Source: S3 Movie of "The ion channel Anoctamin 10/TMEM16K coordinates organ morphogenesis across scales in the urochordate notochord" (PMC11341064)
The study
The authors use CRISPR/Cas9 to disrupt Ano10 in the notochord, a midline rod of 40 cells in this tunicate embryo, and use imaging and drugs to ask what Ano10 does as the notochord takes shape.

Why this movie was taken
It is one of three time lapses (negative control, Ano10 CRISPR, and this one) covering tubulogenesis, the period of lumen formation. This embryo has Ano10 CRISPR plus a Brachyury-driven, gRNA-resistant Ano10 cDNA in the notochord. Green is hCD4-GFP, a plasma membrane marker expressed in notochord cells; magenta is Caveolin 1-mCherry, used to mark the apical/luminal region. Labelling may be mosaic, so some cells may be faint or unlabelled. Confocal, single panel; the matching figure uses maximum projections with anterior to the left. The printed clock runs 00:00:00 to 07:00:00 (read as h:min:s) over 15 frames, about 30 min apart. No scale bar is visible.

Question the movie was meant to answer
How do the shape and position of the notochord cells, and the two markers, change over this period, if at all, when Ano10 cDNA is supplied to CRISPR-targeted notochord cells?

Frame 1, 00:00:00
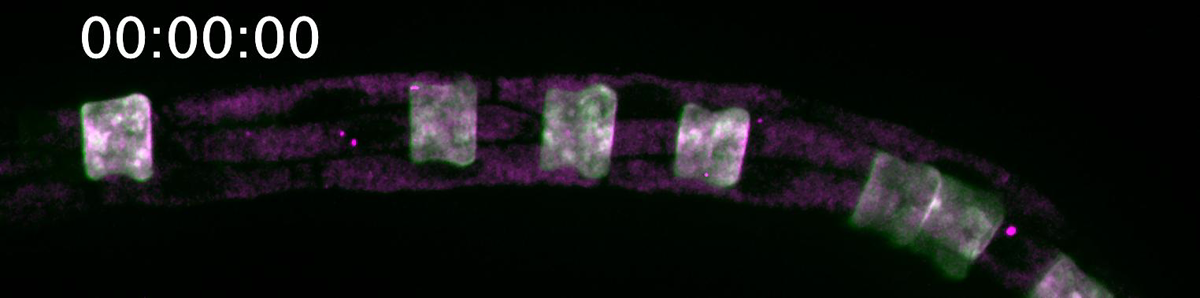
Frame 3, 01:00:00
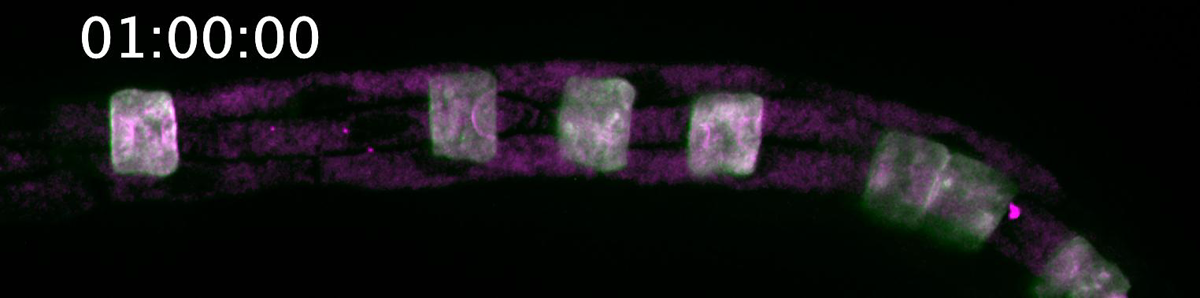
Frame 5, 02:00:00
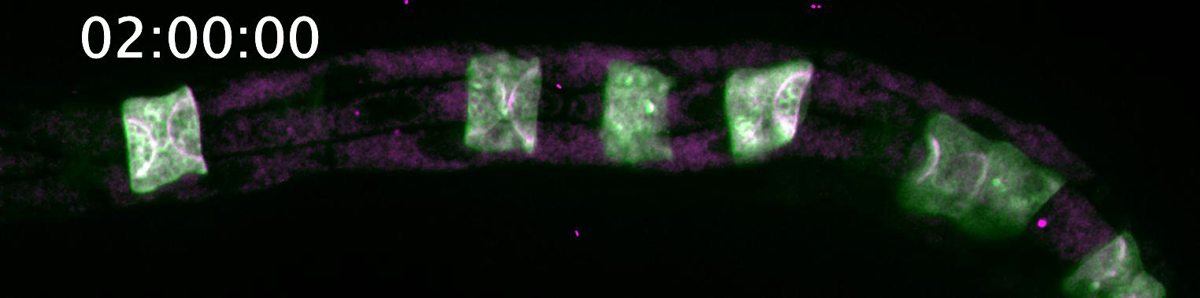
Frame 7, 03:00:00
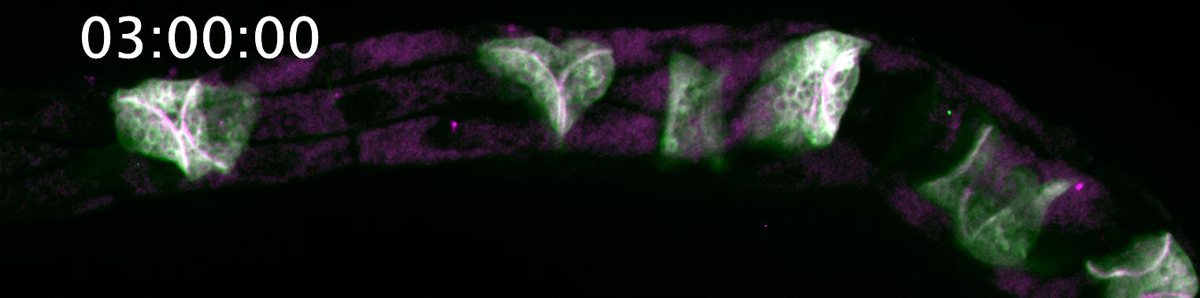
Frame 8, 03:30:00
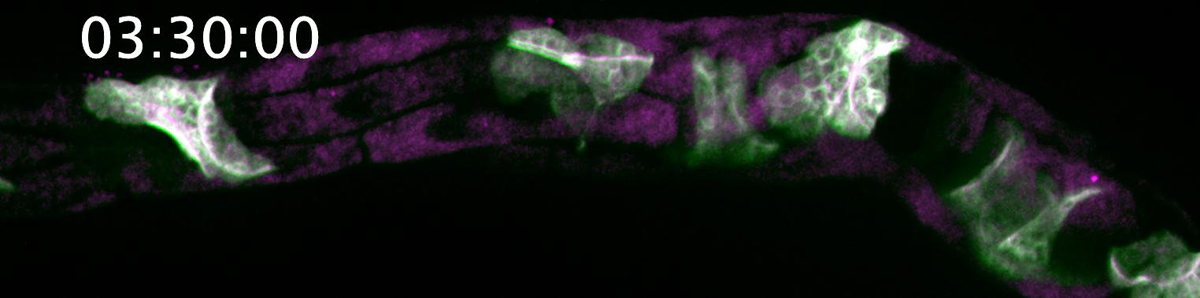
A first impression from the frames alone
The only clear labelled-labelled contact opens later than labelled-unlabelled contacts. Seen: the pair's shared face stays straight or only curved without a resolved pocket through 02:00, while faces against unlabelled neighbours already carry Caveolin-lined arcs by 01:00 to 01:30, including the pair's own anterior face. Established: electroporated constructs are often mosaic and often co-inherited. Inference: unlabelled neighbours may be unedited, so most pockets seen may be helped by a wild-type-like partner. The doubly labelled face is then the most demanding test of rescue. Position in the tail, or two overlapping labels hiding a small pocket, could explain the lag.

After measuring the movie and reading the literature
Labelled-pair lumen opens within the normal timing spread
In one rescued sea-squirt embryo, the single clear contact between two labelled notochord cells opens its lumen later than some contacts but not later than three others, which is too little to show that contact type matters.

What could not be tested comes first. No movie shows which cells are edited or carry the cDNA, and this embryo has 1 scorable contact between two labelled cells. The proposed cause is therefore untested.

Notochord lumens begin as pockets between neighbouring cells. The first reader noted that the face shared by two labelled cells opened later than faces against unlabelled neighbours, and suggested that the unlabelled partner helps.

The local order is real. The shared face is Caveolin-rich but nearly straight until 01:30 (bow 1.0 to 2.8 px), when the pair's anterior face already has an arc 11.5 px inside the cell. The shared face bows 6.0 px at 02:00 in Caveolin, though only 0.8 px in GFP, and a large oval is plain at 02:30. An automatic search did not detect the 02:00 oval above texture, so that time is partly by eye.

The general claim fails on count. Of 9 faces against unlabelled cells, 4 open before 02:00 (one borderline), 2 level with it and 3 later. If I take 02:30 for the shared face, 6 are earlier and 3 level, so it is joint last among ten; a random face would be in that group 4 times in 10. Faint earlier bands in cells 1 and 4 could move more faces earlier. The pair's own posterior face, against an unlabelled cell, is still flat at 02:00.

In two control embryos I could score 4 doubly labelled contacts. The S1 one opens at 00:20 with that cell's other face. In DMSO one is not late, one is level with its own outer face but a frame after a neighbouring cell, and one lags about a frame. Small lags thus arise without Ano10 editing. The CRISPR movie cannot compare types because nearly all contacts are labelled on both sides; its pockets appear at different times from 01:30 on.

The paper reports that lumen radius at the end of initiation does not depend on Ano10. That is size, not timing, so it only weakens the idea. One premise gains support: cutting is 39.0% in labelled and 5.2% in unlabelled sorted cells, the latter including other tissues.

I conclude ordinary variation, about 80%, perhaps exaggerated by overlapping labels. Mosaic neighbours already serve as internal controls for lumen size. A contact-type effect behind a real delay stays at about 4 to 6%.

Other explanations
1. Contact-type effect through incomplete rescue on both sides, or help from a less-edited partner: about 6%. For: pair anterior before shared face; hCD4-positive cells 39.0% cut, hCD4-negative 5.2% (S4A Fig), though the negative pool includes non-notochord cells. Against: 3 of 9 L-U faces no earlier; S1 L-L face on time; a one-frame lag also occurs in DMSO.
2. Visibility, with two overlapping labels hiding a small pocket in a maximum projection: about 8% as sole cause, about even odds as a contributor. For: bright Caveolin and a spot on the shared face from 00:00; bow visible in Caveolin but not GFP at 02:00. Against: S1 resolves an L-L pocket at 00:20.
3. Position at the tail bend: about 6%. Against a simple gradient: the more distal cell shows a Caveolin arc by 01:30, one cell only.

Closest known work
Nearest: PMC10007804 (opened), Ciona DYRK1. Same: mosaic electroporation, lumens surrounded by mutant-expressing cells compared with other pockets in the same embryo. Differs: another gene, lumen diameter not onset, no rescue. What is left as new: nothing established; only the untested idea of onset by contact type.
PMC11341064 (opened; source): same embryo and markers; pooled cells.
PMC10014252 (opened): ELMOD3 mosaic CRISPR, lumen failure in Cas9-mCherry cells; no onset by contact type in passages read.
PMC7661463 (opened): review; polarity depends on neighbours; no mosaic onset comparison in passages read.
PMC13042197 (opened): searched for mosaic/autonomous, only references matched.
PMC11978462, PMC9698811 and others: abstracts only.

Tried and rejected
Automatic ellipse search for the first pocket failed to beat texture and was not used. Bow trace usable for shared and anterior faces, noisy for the posterior face. A simple axial gradient is not favoured because one distal cell has an arc by 01:30. Inhibitor movies S8-S10 were not opened. My earlier statement that the paper makes onset the wrong readout was too strong: it measured radius, not time.

